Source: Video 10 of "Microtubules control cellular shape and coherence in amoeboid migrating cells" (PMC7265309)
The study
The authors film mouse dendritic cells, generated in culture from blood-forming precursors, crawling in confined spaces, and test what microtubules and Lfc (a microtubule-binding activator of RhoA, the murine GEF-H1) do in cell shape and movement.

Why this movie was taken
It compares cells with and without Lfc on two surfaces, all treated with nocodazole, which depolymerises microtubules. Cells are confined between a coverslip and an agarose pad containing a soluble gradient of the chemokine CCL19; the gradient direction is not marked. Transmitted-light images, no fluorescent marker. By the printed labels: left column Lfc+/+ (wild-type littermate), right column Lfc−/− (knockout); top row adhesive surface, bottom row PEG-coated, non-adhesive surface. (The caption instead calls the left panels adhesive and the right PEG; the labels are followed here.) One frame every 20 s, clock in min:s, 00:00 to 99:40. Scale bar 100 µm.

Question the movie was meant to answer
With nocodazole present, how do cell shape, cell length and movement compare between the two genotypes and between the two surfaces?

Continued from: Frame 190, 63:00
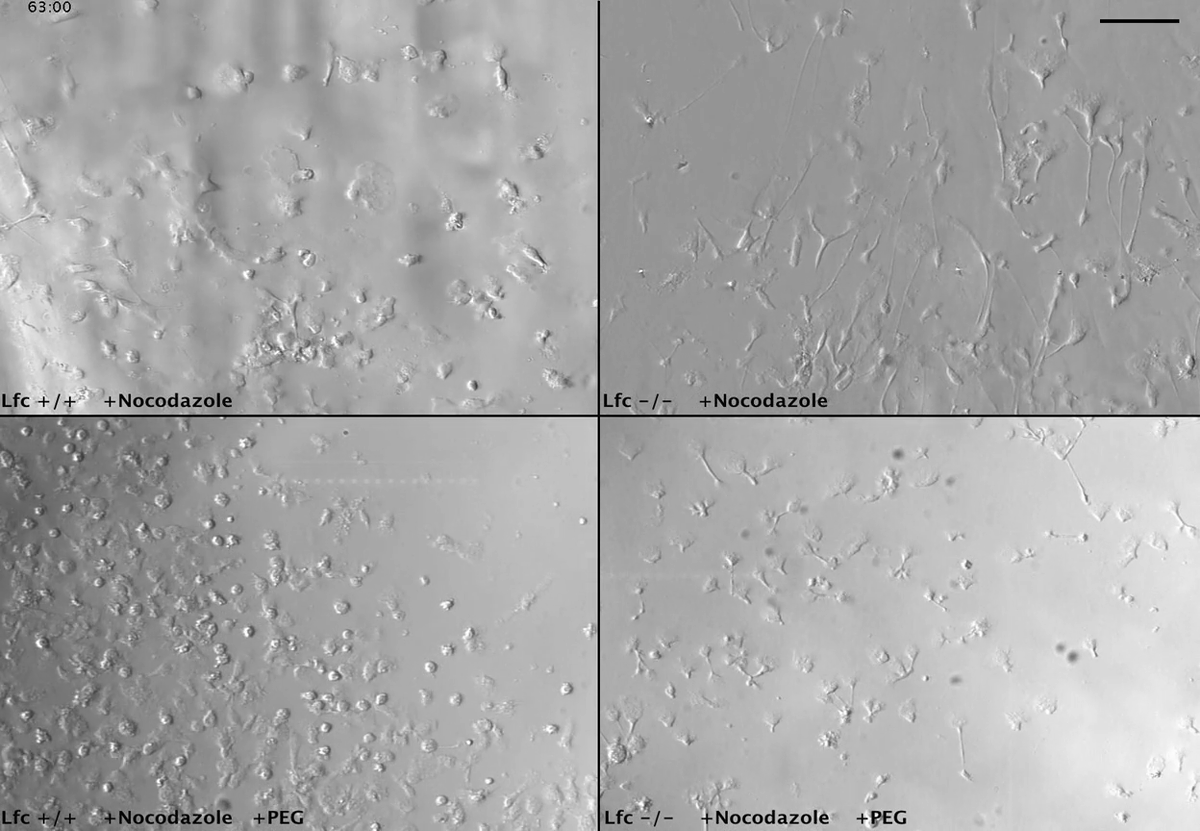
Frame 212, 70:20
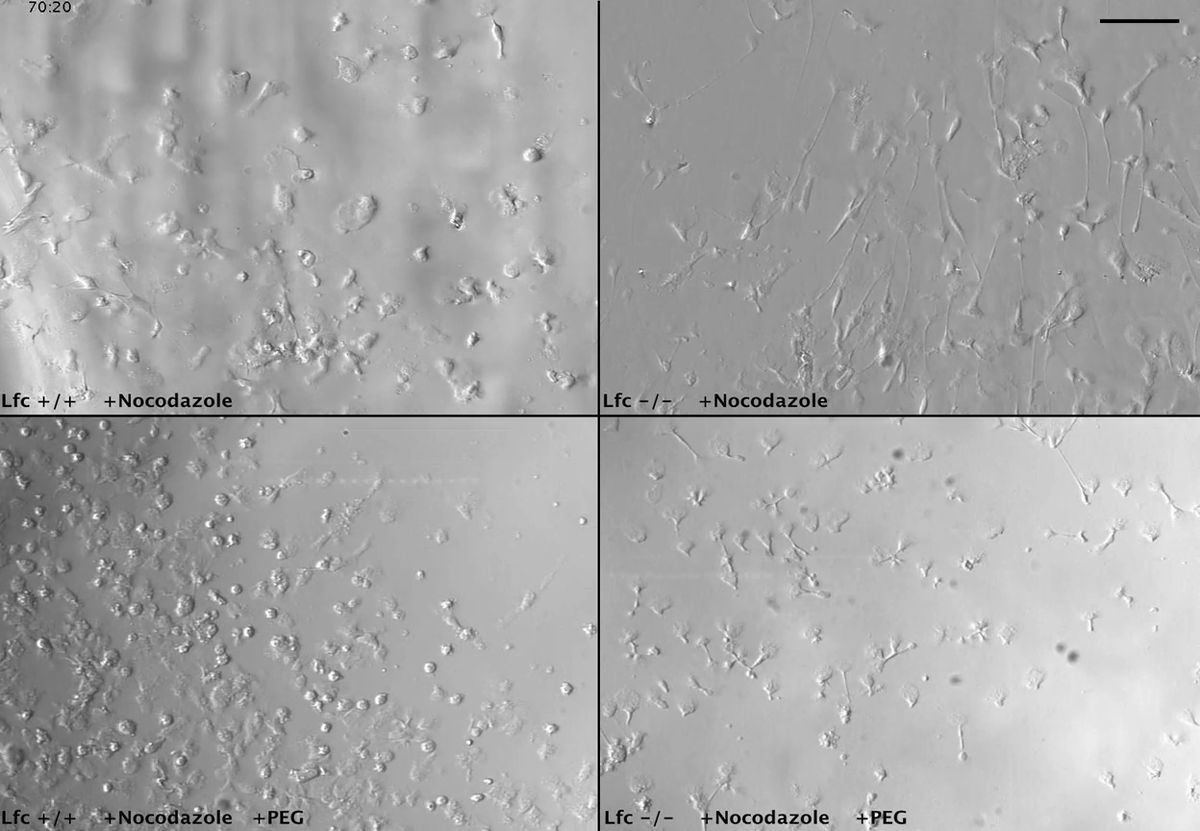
Rear retraction keeps catching up with protrusion in wild-type cells, now including the flattened disc on the adhesive surface. It draws in, thickens into a compact oval and shifts by roughly 40 µm without leaving a tail. Its uniform spreading was therefore a passing state, and strong contraction, probably Lfc-driven, could have reversed it. At the nearby clump, by contrast, a thin upright process lengthens to about 80 µm, so some wild-type protrusions stay out for minutes.

Among adhesive knockouts, the many-fingered fan moves about 40 µm further while its stalk base stays nearly put, again outpacing its rear. The bowed process has disappeared, replaced by straighter outlines, so it either released or was pulled taut.

On PEG, a knockout stalk shortens by about 25 µm as its base rises beneath a nearly stationary front, consistent with residual contraction freeing a weakly anchored rear. Compact knockouts there keep moving the same way. Not all wild-type cells on PEG are rounded: a ragged group draws out into a strip about 100 µm long toward the sparser field, perhaps several cells in contact.

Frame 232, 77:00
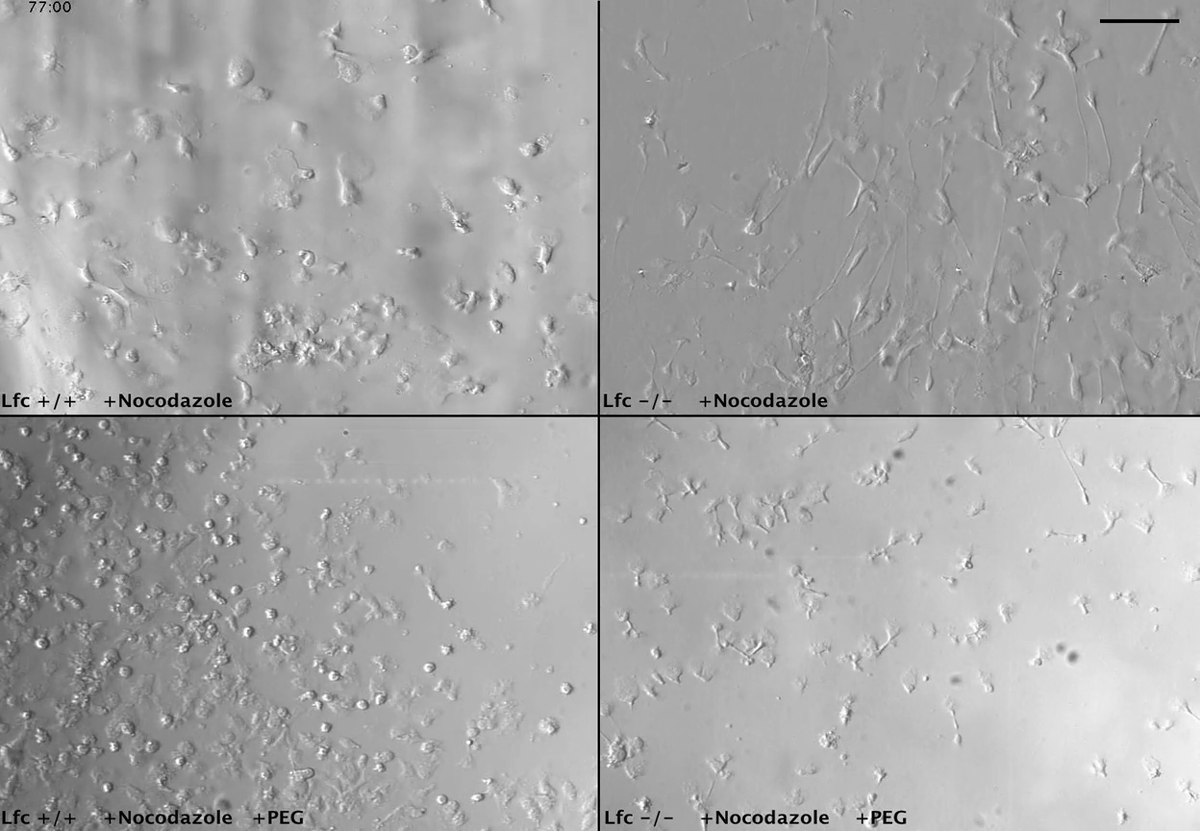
Wild-type cells on the adhesive surface repolarise and still hold their ends together. The flattened former disc shrinks into a smaller lobed body within about three minutes, then draws out into a pear shape roughly 30 µm further on, with no long tail. The upright process above the clump retracts within a few minutes, and a nearby branched cell group extends arms, then gathers them in, as expected if strong, probably Lfc-boosted contraction removes protrusions.

Most adhesive knockouts keep long processes. On the right, though, a short body now lies ahead of a branched mass where a continuous outline of about 200 µm ran, suggesting late rear release or separation of touching cells.

On PEG, a row of knockout fans in the upper group shifts about 40 µm without leaving long tails, so protrusion and weak contraction can carry whole cells when anchorage is low. The nearly 100 µm outline persists, however. The ragged wild-type strip there shortens, and an elongated neighbour advances, while most wild-type cells stay rounded.

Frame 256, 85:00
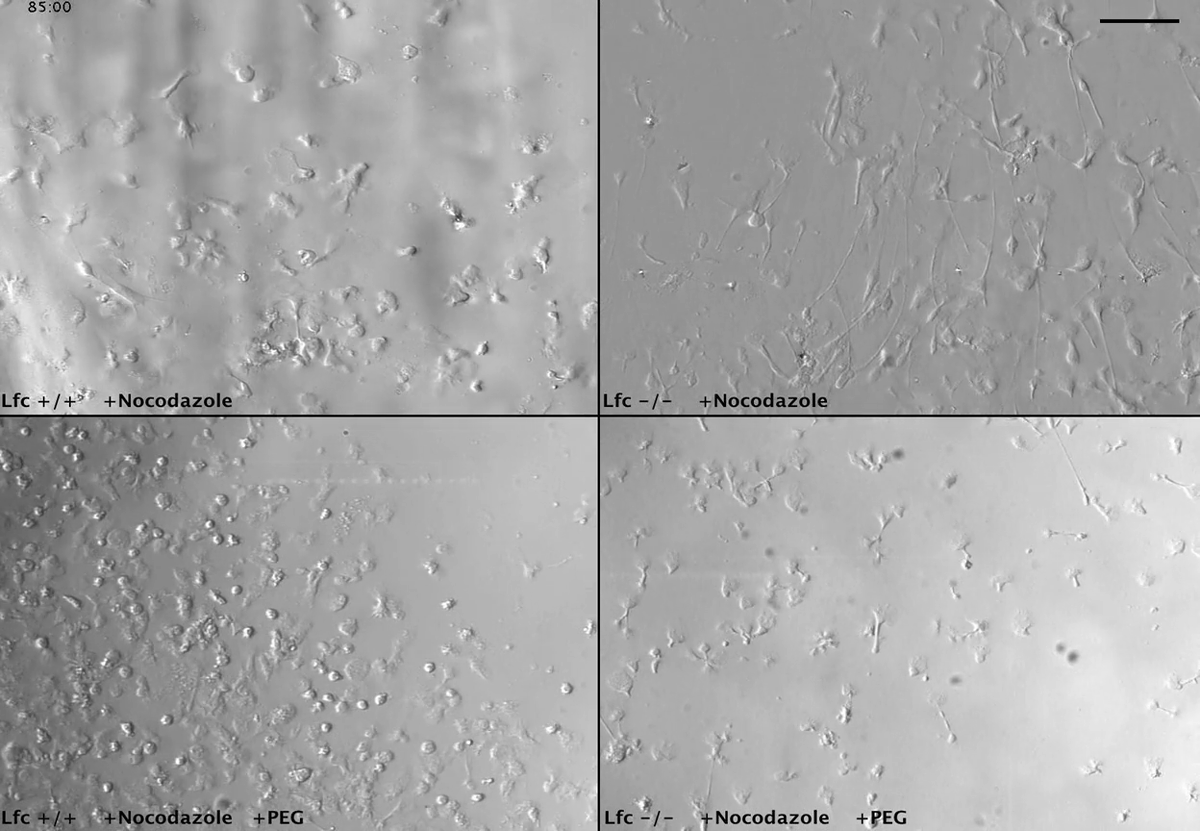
Wild-type cells on the adhesive surface still switch shape without staying stretched. The pear-shaped former disc first throws out a broad, thin veil, then narrows within about four minutes into a rod roughly 80 µm long. It then shortens into a branched body close to where it started. Its actin machinery protrudes freely, but strong, probably Lfc-boosted contraction seems to gather the ends again. Polarity is short-lived, so reshaping yields little net travel here.

Among adhesive knockouts, delayed rear release is visible: the lower junction of a long V-shaped outline toward the right moves up by nearly 50 µm, about 6 µm per minute, while its long process still spans about 150 µm. The second arm's lower tip has already come free of the junction. Further left, one of the longest threads is gone, and broad, ruffled bodies now lie along its former path, either by release or because neighbours moved in.

On PEG, the upper knockout group moves on by roughly 30 µm. Short, straight stalks form elsewhere, and the stalk with the fixed base reaches about 105 µm as its branched front creeps away. Most wild-type cells there stay rounded.

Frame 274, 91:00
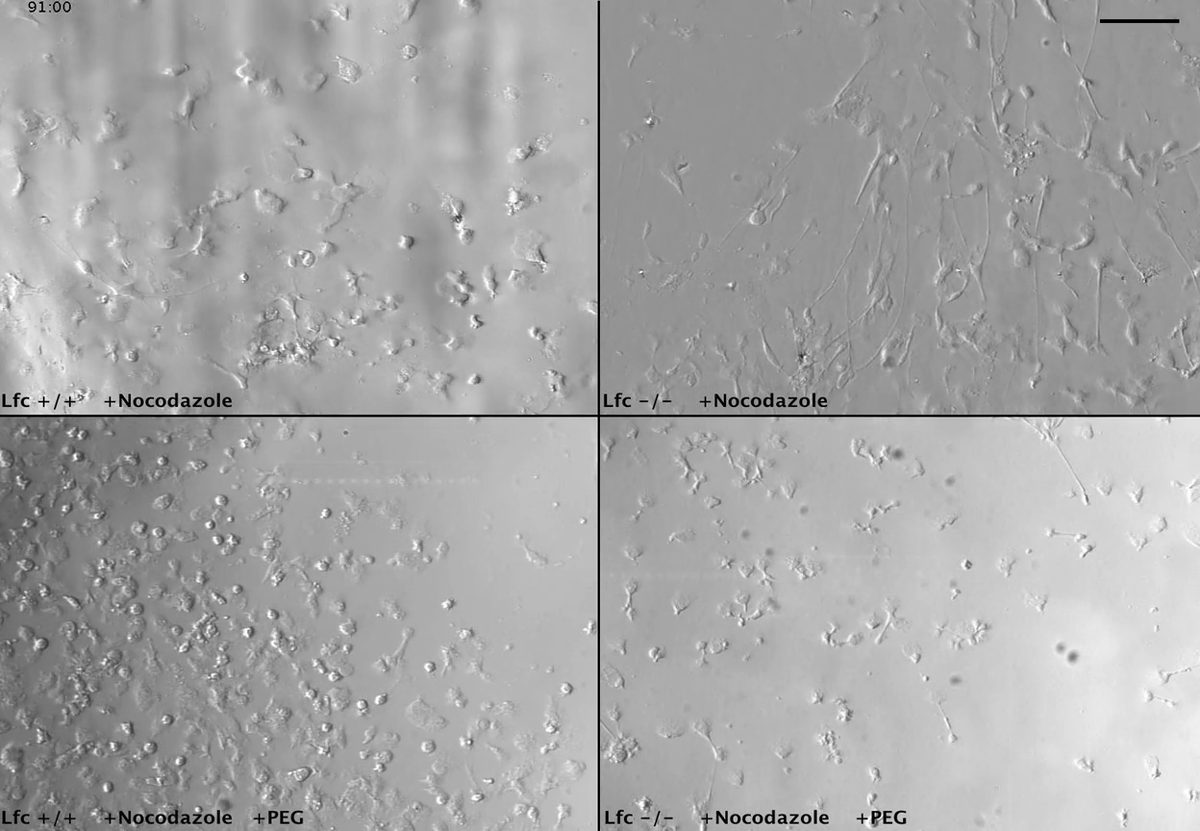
Wild-type cells on the adhesive surface can link into long outlines while still reshaping individually. Above and left of the clump, a lobed group, a short rod and a flattened body join into a chain of roughly 130 µm, so this length is best read as several cells in contact. The branched former disc flattens into a thin veil, then gathers into a body with a slender leg. Nearby, a rounded cell loses its short tail within about two minutes, consistent with strong, probably Lfc-boosted contraction. A faint thread over 100 µm long appears beside an elongated cell; it may be a thin process or the edge of a flat veil.

Among adhesive knockouts, a ruffled front sends a process of about 100 µm toward the sparser field. The V-shaped outline keeps both arms, now meeting at a small body above, and shortens as its lower junction rises, again pairing rapid protrusion with late release.

On PEG, the stalk of roughly 100 µm still does not release: its base stays where it was, and only the branched front drops back by about 10 µm. Another small knockout lengthens above a fixed tip. Most wild-type cells there stay rounded.

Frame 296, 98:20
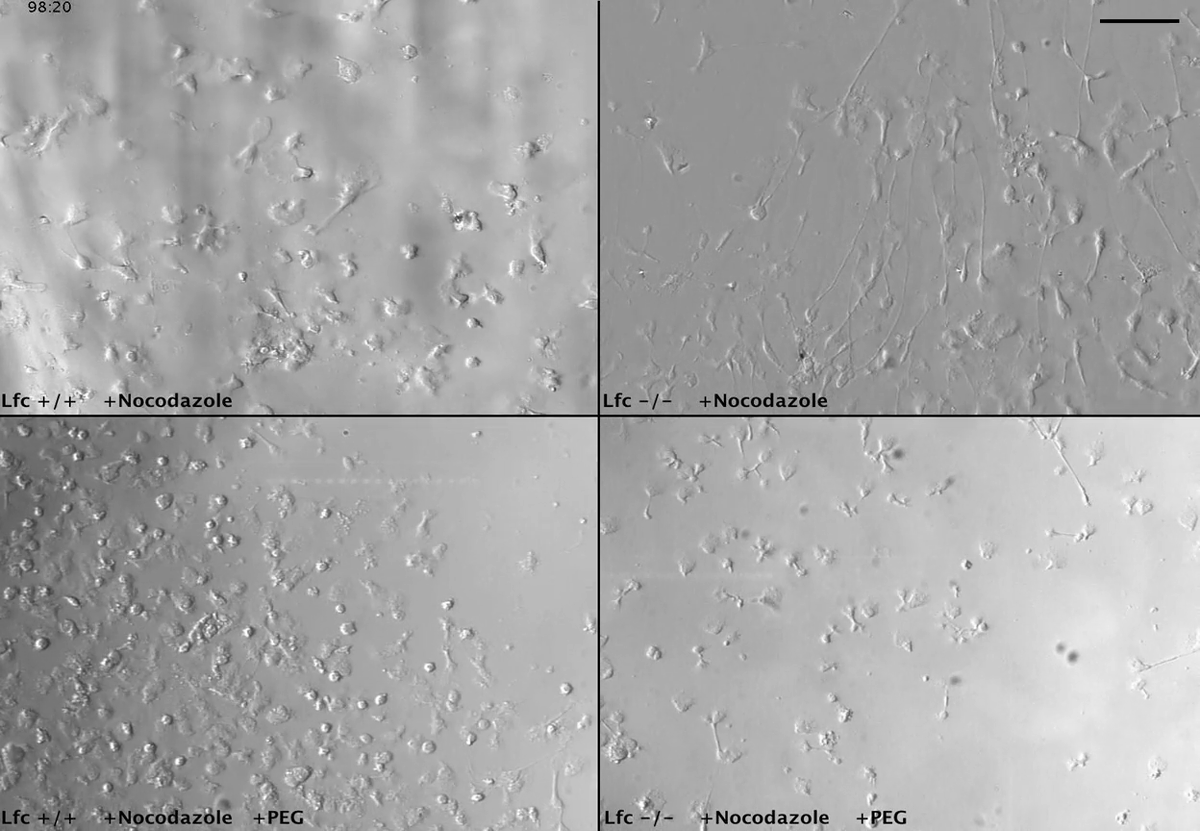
Wild-type cells on the adhesive surface can also hold a stretched shape for minutes. The branched former disc keeps its broad, veil-like front while its slender leg thickens into a straight tail. Within about two minutes it spans roughly 90 to 100 µm, and it stays that long, so even strong, probably Lfc-boosted contraction does not always free the rear at once. The neighbouring chain, however, soon breaks into separate bodies, one of them star-shaped, confirming that its length was shared between cells.

Among adhesive knockouts, the ruffled front carries its process at least 50 µm further, to the field edge, with its base still in place. Toward the right, a stalked outline now sits higher and shorter, consistent with late rear release.

On PEG, one short knockout stalk finally frees its rear: the base rises by nearly 30 µm beneath a front that advances little. The clustered cells separate into compact stars and fans, while the long straight stalk near the top keeps its base. Most wild-type cells there remain rounded, with little net advance.

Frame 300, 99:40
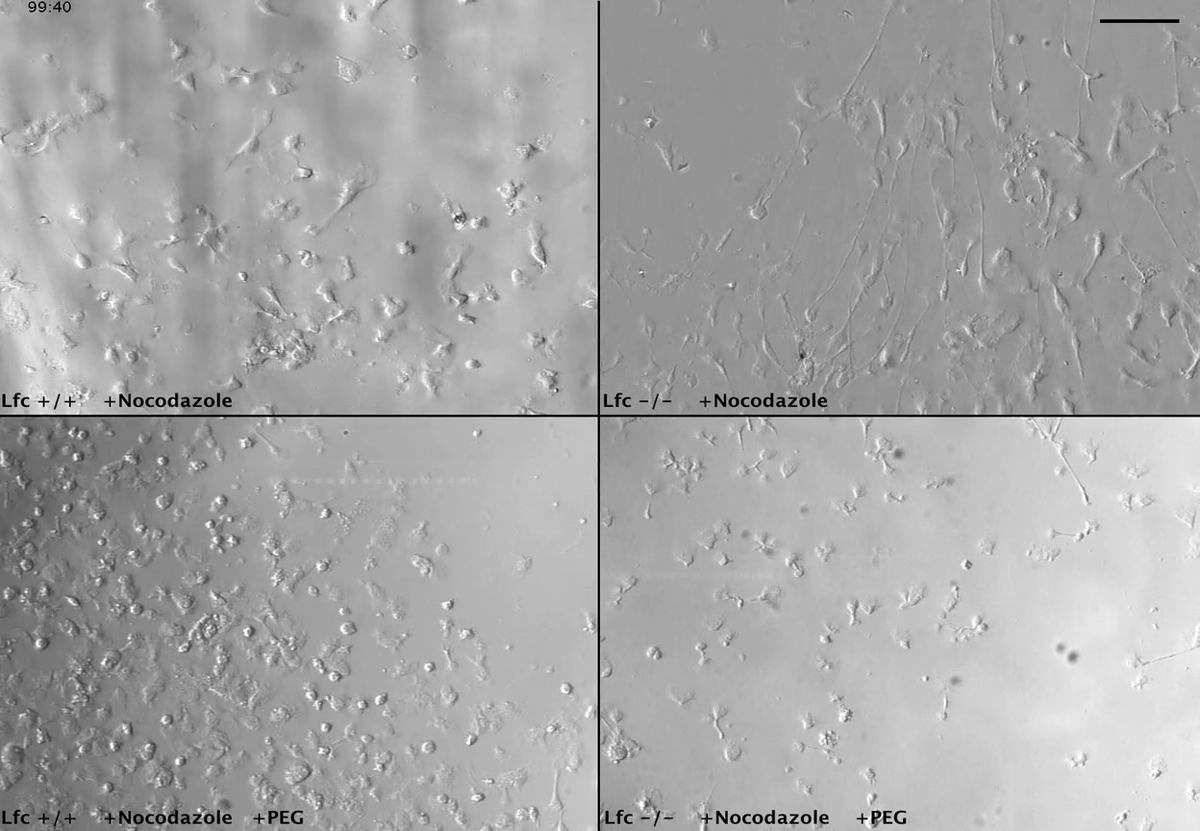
Contraction and protrusion keep trading places in wild-type cells to the end. On the adhesive surface, the cell with a balloon-like veil, up and to the left of the tailed former disc, narrows into a spindle roughly 90 µm long within 80 s. A flat neighbour shrinks to a ragged body, and the former disc keeps its tail, so even strong contraction lets some cells stay long for a while.

Most adhesive knockout processes hold, including the one reaching the field edge. One crescent-shaped knockout compacts while the thread beside it stays in place as faint beads, more like a remnant than a process being drawn in. On PEG, knockouts rebranch over short stalks while the straight ones persist; wild-type cells remain mostly rounded.

Overall, extreme length was commonest where Lfc was absent and adhesion present, and steady travel in one direction was seen in knockouts on both surfaces but hardly in wild type. The simplest reading is that low adhesion helps a knockout's rear keep up, whereas Lfc-driven contraction without microtubules keeps wild-type cells short but unsettles their polarity. Cell contacts and differing density complicate the comparison.

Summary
Dendritic cells advance by actin-driven protrusion, while actomyosin contraction must retrieve the rear. From other work, nocodazole releases Lfc from microtubules and activates RhoA (PMC12533555), so wild-type cells lose microtubules but gain contraction; knockouts lack that Lfc-dependent boost. The genotypes already differed at 00:00.

Knockouts moved persistently toward one side on both surfaces. On the adhesive surface, compact cells travelled whole at about 10 µm per minute (00:00–14:20), while long cells advanced their fronts at 5–6 µm per minute and left their rears behind; one outline exceeded 200 µm at 26:00. Its thread later faded and its parts separated (35:40–46:00), and other rears released late (85:00). On PEG, most knockouts were short fans. One stalked cell travelled about 230 µm between 26:00 and 70:20 with its tail following, but another stalk kept its base fixed.

Adhesive wild-type cells alternated between compact, flattened and elongated shapes: one spread into a disc (63:00), compacted (70:20) and later held a tail of 90–100 µm (98:20). On PEG they mostly stayed rounded, with more ragged, flattened bodies later.

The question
The movie answers most of it. For shape and length, extreme lengths are commonest in adhesive knockouts (00:00, 26:00, 70:20, 99:40), wild-type cells are generally shorter, and knockouts on PEG are mostly short and branched. So low adhesion, like Lfc-driven contraction, probably helps the rear keep up.

For movement, direction separates the genotypes better than speed. Among compact cells that could be followed and moved more than 10 µm in 5 minutes, about 95% of knockouts on either surface went toward the same side, against about 60–65% of wild-type cells. Net drift was about 1.5 µm per minute in knockouts on both surfaces, 0.5 in adhesive wild type and near zero in wild type on PEG. About a quarter of followed cells moved over 15 µm in 5 minutes in every condition except wild type on PEG, where it was about an eighth. Adhesive wild-type cells are therefore motile but poorly directed. In T cells, nocodazole likewise raises RhoA activity and lowers persistence, and blocking ROCK restores it (PMC2808253), so excess Lfc-driven contraction probably unsettles polarity here.

Branched, touching or very long cells escape such tracking. Single fields, unequal density, an unmarked gradient, no untreated controls and the caption's conflicting surface labels limit the conclusion.

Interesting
1. Some knockout rears stay fixed for tens of minutes even on PEG: one stalk's base hardly moves from about 41:00 to 99:40 while the stalk reaches roughly 100 µm, as other knockouts pass by. Residual adhesion or agarose trapping could anchor it. I am sure of the persistence, unsure of the cause. Integrin-deficient cells and interference reflection imaging would test adhesion; changing the confinement would test trapping.

2. One wild-type cell passes through disc, oval, rod and tailed shapes (63:00–98:20) with little net travel. Contractility and polarity may fluctuate within single cells rather than stay uniformly high. The shape changes are clear, but the mechanism is a guess. A RhoA biosensor with labelled myosin, plus ROCK inhibition, would test it.

3. Losing Lfc leaves nocodazole-treated cells well directed, and adhesive knockout processes become roughly parallel (70:20, 99:40). The shared direction is convincing; CCL19 guidance is likely, but crowding or following neighbours' paths could contribute. Reversing or flattening the gradient at matched density, with sparse membrane labelling, would separate these and resolve individual cell lengths.

